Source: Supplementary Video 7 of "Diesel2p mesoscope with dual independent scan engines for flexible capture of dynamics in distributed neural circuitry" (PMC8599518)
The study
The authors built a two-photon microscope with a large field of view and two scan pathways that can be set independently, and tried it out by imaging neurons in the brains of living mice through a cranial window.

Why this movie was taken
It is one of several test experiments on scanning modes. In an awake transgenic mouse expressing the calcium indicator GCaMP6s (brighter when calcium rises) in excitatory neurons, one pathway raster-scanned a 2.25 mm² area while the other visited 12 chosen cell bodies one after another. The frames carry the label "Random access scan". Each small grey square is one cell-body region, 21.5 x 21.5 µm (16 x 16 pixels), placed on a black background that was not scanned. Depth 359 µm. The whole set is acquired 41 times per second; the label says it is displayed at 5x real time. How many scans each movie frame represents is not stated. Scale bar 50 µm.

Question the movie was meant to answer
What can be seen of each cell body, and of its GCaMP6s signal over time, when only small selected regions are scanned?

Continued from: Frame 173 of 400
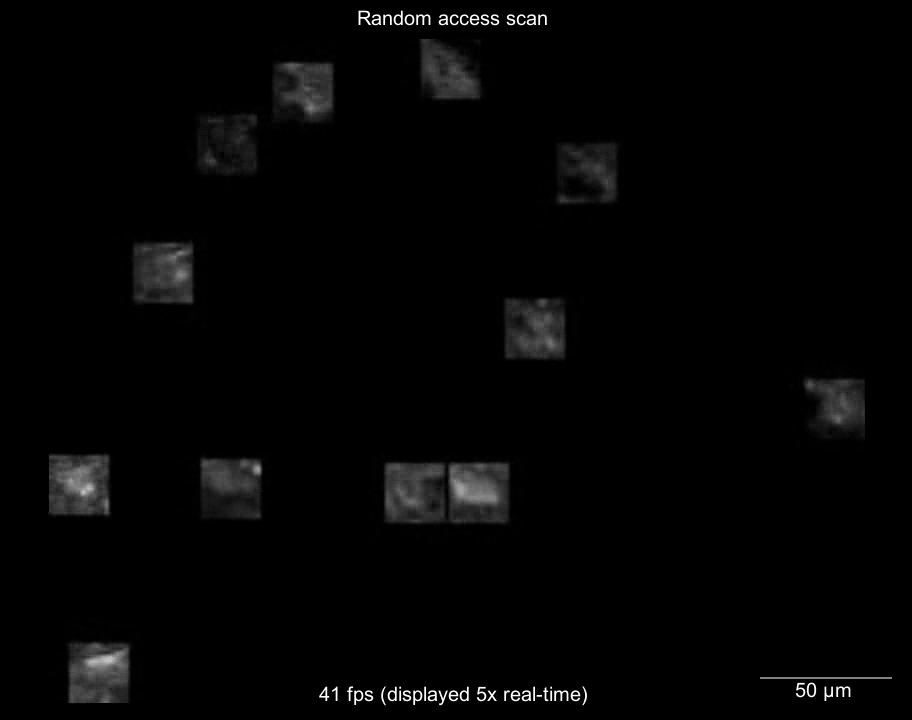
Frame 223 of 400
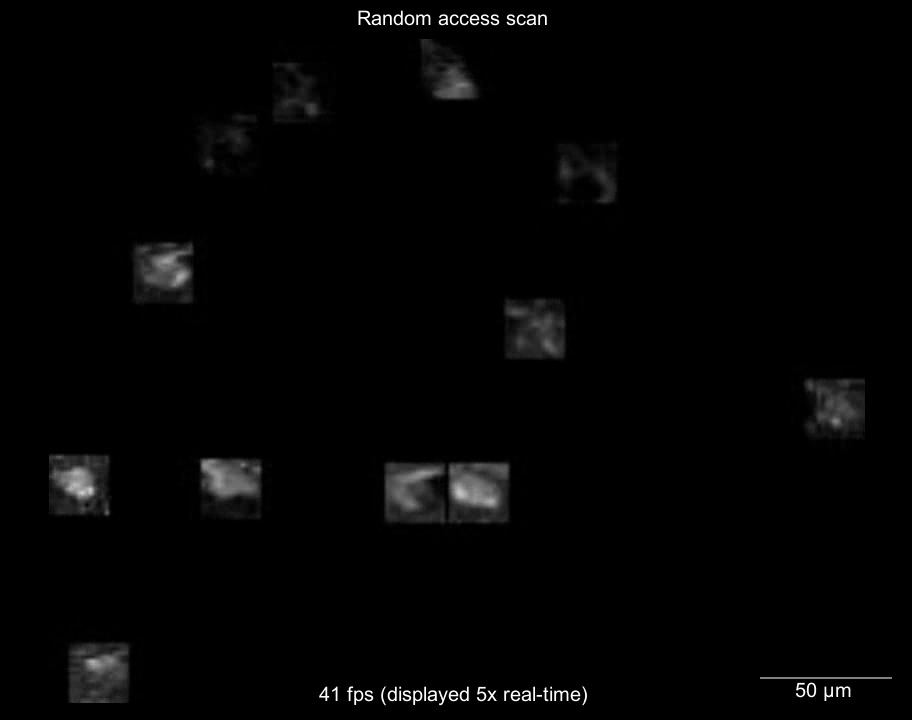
The middle-left neuron probably fires several bursts in a row, after a stretch dominated by calcium clearance. Its soma jumps from a dim baseline at frame 193, then dips and recovers more than once before declining, so calcium is repeatedly added before it is cleared. The far-left soma hardly joins the first jump, rises later and more gradually, and peaks near frame 214 as a compact, bright body. Any shared input between these two is therefore loose here. The hollow cell brightens at frames 201-202 and then fades. Early on, the lower slanting process in the lowest patch doubles within about two frames near 177 and fades slowly while the structure above it changes little, as expected of a calcium transient in a separate neurite.

From about frame 212 the patches are displaced together by roughly half to one micron and stay displaced. The rimmed soma brightens then with its upper process, a bright line sharpens along the upper arm of the left pair cell without its band brightening alike, and the middle-left spot weakens. A change of depth probably accompanies the movement, so these late changes and the rounded far-left shape cannot be assigned to firing alone. The streak above the left cell stays dim, as does any clear transient in the right cell.

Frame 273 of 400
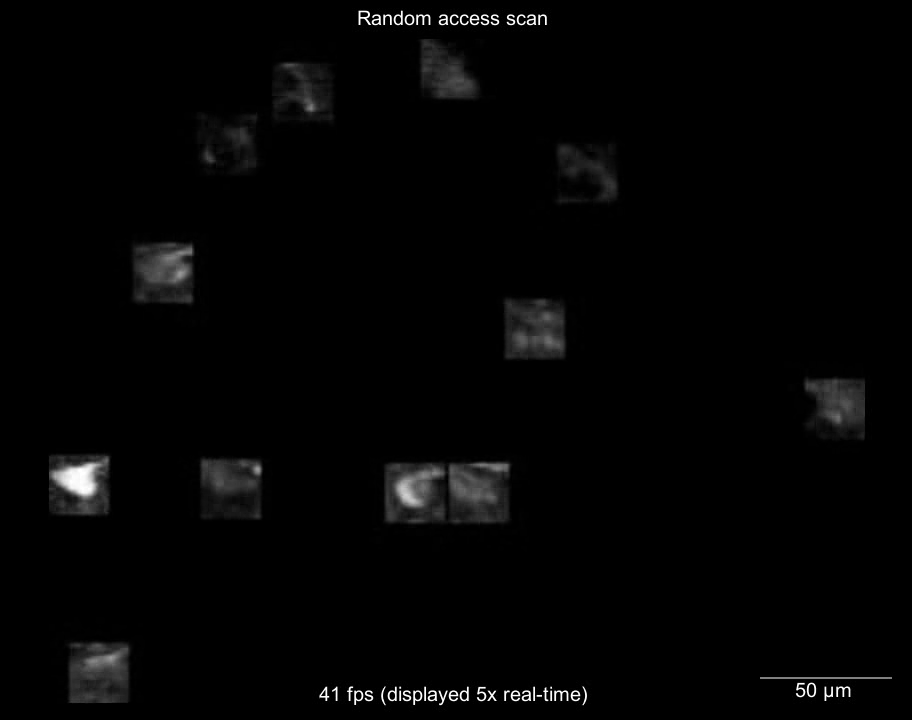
The far-right neuron fires a strong burst early in the interval, jumping more than threefold at frames 236-239 with its upper-left process. The far-left, middle-left and topmost somata rise modestly at about the same time and then clear calcium, so a shared drive is plausible; the right cell of the pair joins only slightly. The lower slanting process in the lowest patch brightens a few frames earlier, near 233, and decays slowly, so it probably carries its own calcium transient. The patches move by up to about a micron between frames 240 and 250, which may distort the smaller declines.

Near the end, the far-left soma leaps from a speckled glow to near saturation at frame 267, filling its wedge-shaped outline. The middle-left soma rises only modestly with it and is dim again by frame 273, so any shared drive does not bind them with equal strength on every burst. The left cell of the pair also brightens, outlining its cytoplasmic band, while the right soma fades. The streak along the upper edge of the right patch rises with the left cell although the right soma is dimming, supporting its origin in the left cell. The rimmed soma and its process rise modestly. The patches shift little during the far-left leap itself, so calcium entry explains it best.

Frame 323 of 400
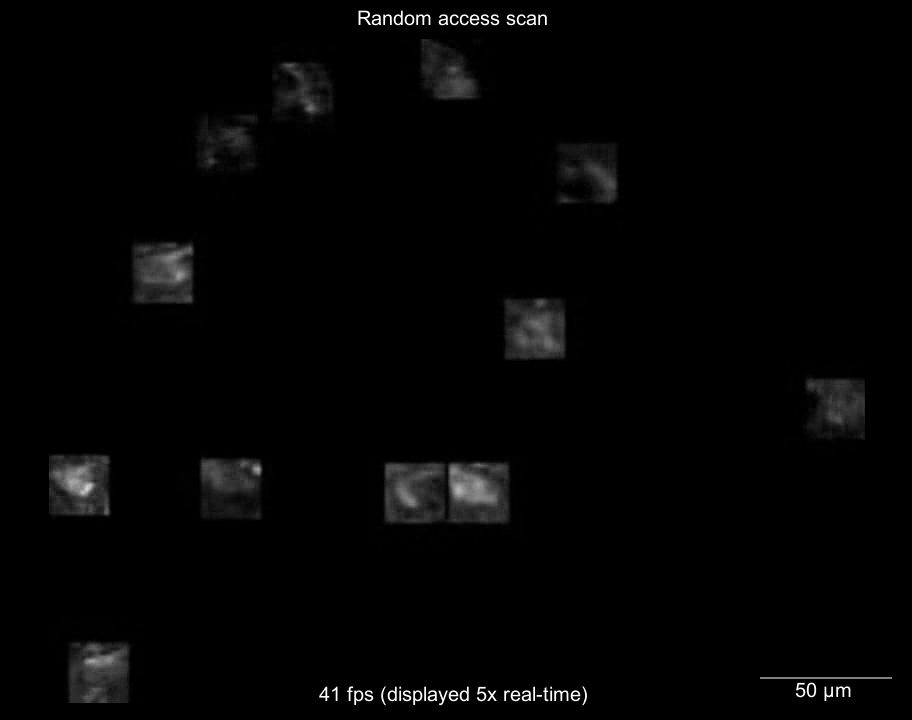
The jumping cell probably fires one short burst while the far-left neuron's large calcium load clears. All patches, background included, first dim together by about a third at frame 277, without a lasting displacement, and recover at once; this brief shared change makes the small gains just afterwards unreliable. The jumping soma rises far beyond that recovery at frames 279-280 and then falls most of the way to baseline within about ten frames. A slanting process in the hollow cell's patch lights up at the same moment.

The far-left soma has already begun to fade before the shared dip, rebrightens to a moderate level at frame 280 and drops to a speckled glow by about 301. It then recovers clearly around frame 310 before fading again. The middle-left soma gives small rises near frames 298 and 315, probably brief bursts.

The left cell of the pair fades, brightens again near frames 283-286 and then declines, while the right soma slowly regains an intermediate level, which suggests modest firing. The streak along the right patch's upper edge dims after the left cell's last rise, again supporting its origin there. The lower process in the lowest patch brightens near 309-310 and fades slowly, so it probably fires with the far-left recovery rather than moving into view.

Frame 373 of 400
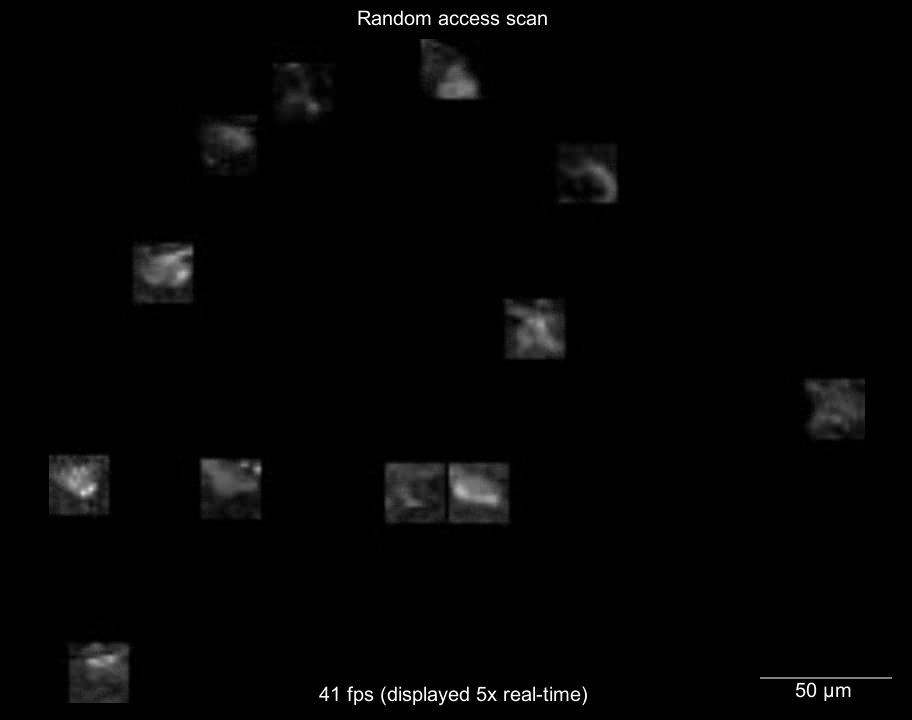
Several neurons probably fire modest bursts at staggered times, with none nearing the saturated peaks seen earlier. The hollow soma brightens early and holds its signal until about frame 354, then drops; the upper-right cell, usually almost dark, reaches a clear peak near frame 335 alongside it, and the right cell of the pair rises modestly too. The middle-left soma climbs over several steps from near baseline, which suggests accumulating spikes rather than one intense burst, and fades at the end. The far-left soma falls during the first of these steps but brightens again around frames 368-371, as the middle-left soma peaks, then dims. The two are therefore loosely coupled here at most.

The central soma above the pair brightens at frames 361-362, filling its usual dim cross-shaped outline. The jumping cell stays almost invisible until frames 365-366, then fills abruptly and begins to dim, a time course it has shown before. The topmost and rimmed cells also end brighter. The hollow cell is falling as these rise, so a common neuropil signal is unlikely. The patches jolt by about 1.5 µm at frame 367 and settle within a few frames, so the far-left and topmost gains just afterwards are less certain.

The right cell of the pair partly clears its calcium, while its left neighbour fades to a remnant band.

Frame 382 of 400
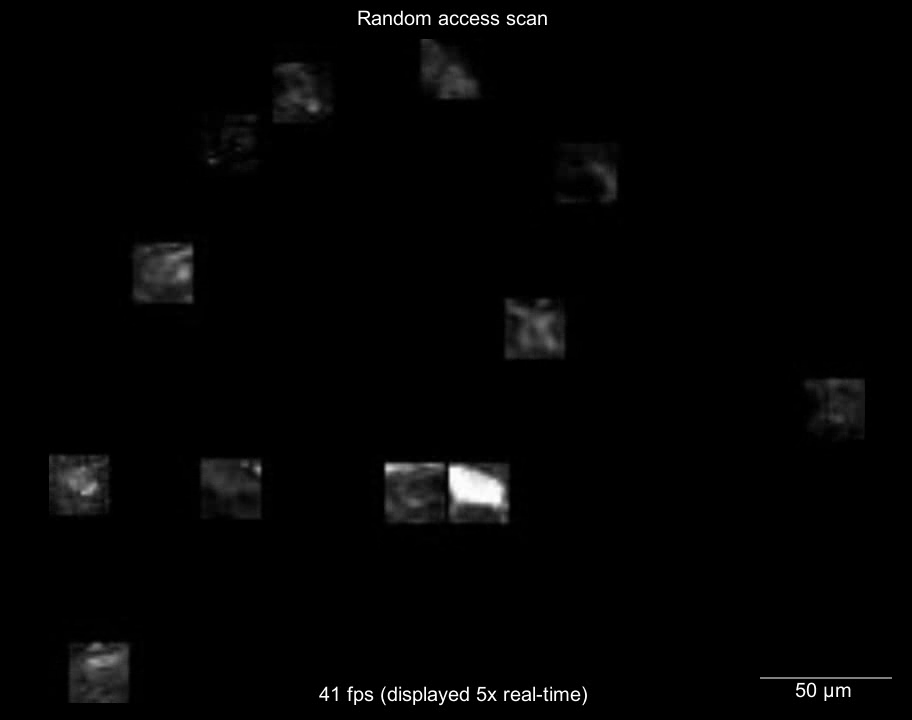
The right neuron of the adjacent pair fires a strong new burst, most likely many closely spaced spikes, while other cells fade. Its soma dims slightly at first, begins to rise at frame 381, then leaps to near saturation within about one frame, filling the same outline. The streak along the upper edge of its left neighbour's patch brightens in step, while the neighbour's own band stays faint. This again separates the two sources and favours the streak being the right cell's dendrite, although a co-active process from another neuron remains possible.

The jumping cell sinks nearly to baseline, ending another brief transient, and the middle-left soma also fades; the neighbouring spots outlast both somata, as before. The topmost, upper-right and far-right cells dim too, but by frames 378-380 every patch, background included, has dimmed by roughly a quarter, so only part of this is clearance. The hollow cell brightens briefly and modestly, perhaps from a few spikes. With the other cells fading, a shared neuropil rise cannot explain the right cell's jump.

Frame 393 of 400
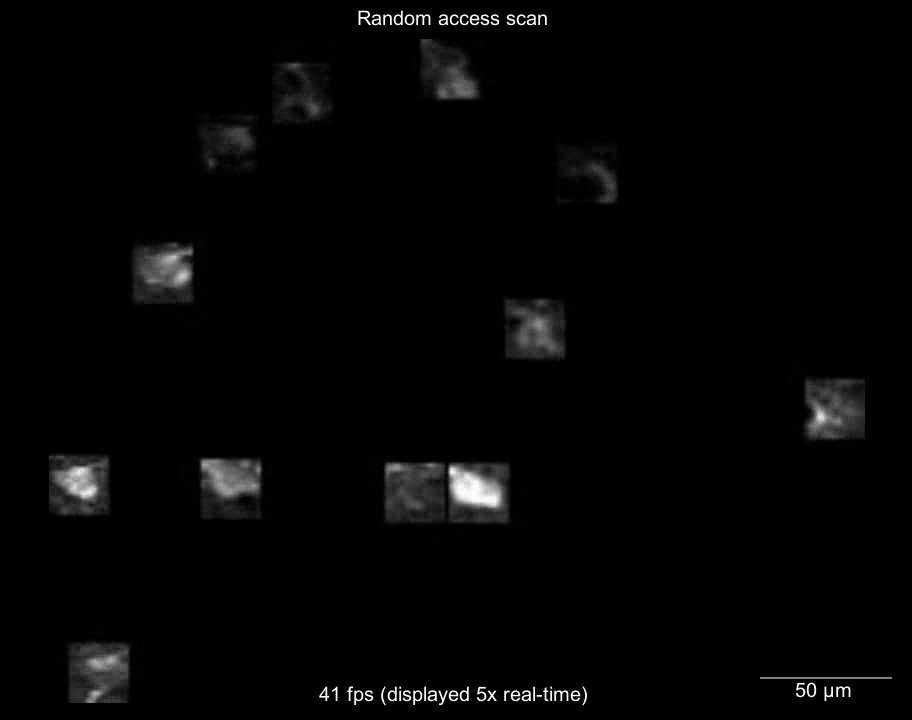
The middle-left and far-left neurons probably fire bursts together again, while the right cell of the pair begins to clear its calcium. The middle-left soma stays dim until late, then nearly doubles within one frame at 391, with its lower edge sharply outlined. The far-left soma starts up alongside it but builds more gradually into a compact, bright body. This repeat favours intermittent shared input, though not a direct connection.

Other processes light up at the same time. A branched process at the far-right cell's edge more than doubles at frame 393 while its somatic ring stays dimmer, as it did at two earlier moments, so it probably carries calcium of its own or belongs to another cell. The lower slanting process in the lowest patch also brightens. However, the tissue jolts back and forth by about 1.5 µm around frames 390-392 and the spot beside the middle-left soma weakens, so a change of depth may contribute. The modest late gains in the rimmed, jumping and topmost cells cannot be assigned to firing alone.

The right cell of the pair leaves saturation gradually, and the streak above its neighbour fades with it, again fitting that cell's own dendrite.

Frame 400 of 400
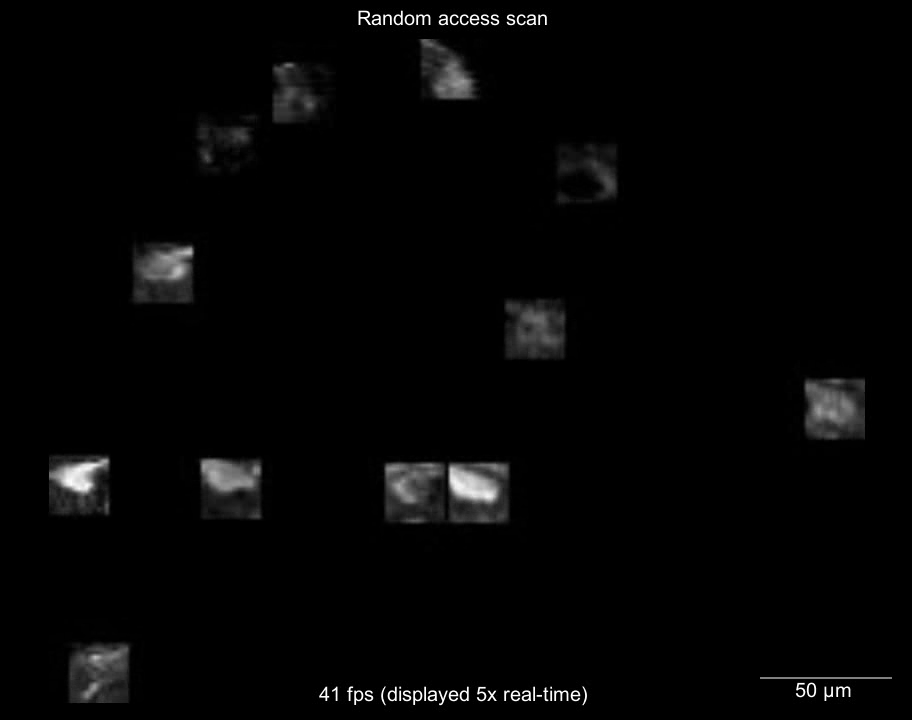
The right cell of the adjacent pair keeps clearing calcium, slowly and without a rebound, while its left neighbour probably begins a modest burst. The left cell's cytoplasmic band nearly doubles around its darker centre. The streak on the right patch's upper edge gains about as much, whereas the streak on the left patch's upper edge changes little, again assigning the first to the left cell and the second to the right. The middle-left soma sags slightly, then rebrightens at the very end within the same outline, perhaps from a few more spikes, and the topmost soma gains about a third.

The tissue is still moving: all patches are displaced together by up to about 1.4 µm near frame 396 and move the other way by frame 400, probably with some change of depth. The far-left soma brightens and spreads from a compact body into a wedge, and the far-right cell's branched process fades while its rounder soma brightens. Continued firing and movement therefore cannot be separated in these two cells, and movement may also help the left band.

Overall, the small patches preserve most somata's identities and their large, independent transients, but tissue movement, brief shared changes in brightness and crossing neurites leave smaller changes ambiguous.

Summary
When these excitatory neurons fire, calcium enters the soma and GCaMP6s brightens; pumping and slow unbinding then dim it. Times are frame numbers, because the scans per frame are not stated. Many transients were staggered, but several cells rose together near 97, 238, 279 and 391-393. The rimmed soma leapt to near saturation at 19 and again at 42, and the topmost at 25. The far-right cell burst near 64, 146 and 238. The left cell of the adjacent pair burst at 73 and again at 84, when the right cell also filled. The right cell dimmed slightly by 120, refilled by 123 and cleared gradually from about 130, probably reflecting sustained firing. The middle-left and far-left somata both peaked near 97 and 126, then recovered at different rates. The far-left cell leapt again at 267. The jumping cell gave brief transients near 16, 98, 120, 280 and 366. The right cell of the pair burst once more by 382 and was clearing at 400. All patches moved together, by up to about 1.4 µm, notably at 64-71, 85-96, 212-231, 240-250, 367 and 390-400, and dimmed together briefly near 61, 183, 277, 326 and 380.

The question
The movie answers partly. Each patch usually holds enough of a soma to follow its GCaMP6s signal, sometimes with a cytoplasmic ring around a probable nucleus (far-right cell, frame 64), plus crossing neurites. Large transients are clear and separate between cells: at 126 the right cell of the pair is near saturation while its left neighbour stays dim, and by 323 both near-saturated left-side somata have faded. Small changes are less secure. The tissue moves, probably with some change of depth, all patches sometimes dim together, the lowest patch shows mainly streaks, and saturation hides peak sizes. Patch-wide averages would also mix cells where neurites cross. Individual spikes, whole dendrites and unscanned neighbours cannot be seen, and no traces or calibrated times are shown.

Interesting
First, the far-left and middle-left somata repeatedly brightened close together (near 97, 119, 126, 146, 238 and 391). Their frame-to-frame changes correlate at 0.58, against a median of 0.26 for all pairs. However, the middle-left jump at 193 and the far-left leap at 267 were matched only weakly, and other cells joined some events. Intermittent shared input could explain this. Confidence is low to moderate, since shared brightness changes and movement add to the correlation. Longer recordings with motion correction and behavioural tracking would test it; paired recordings or single-cell photostimulation would test for a connection.

Second, the right cell of the pair stayed near saturation for about 50 frames, whereas the jumping cell's transients halved within 5-9, and it never showed a dark nucleus. It may fire in sustained bouts, or have high or nuclear indicator that slows its signal. I am confident of the difference, not the cause. Cell-attached recording during unsaturated imaging, plus a nuclear marker, would separate these.

Third, several neurites carry transients of their own. The streak over each pair member follows the other cell's soma. The lower streak in the lowest patch (65, 177, 234, 310) and the branch at the far-right cell's edge (49, 97, 393) rise within a few frames and fade slowly while the structures beside them change less. These are probably dendrites or processes of other cells; confidence is moderate, because movement overlaps some of these times. Sparse labelling, an inert structural marker and fast volumetric imaging would test this.

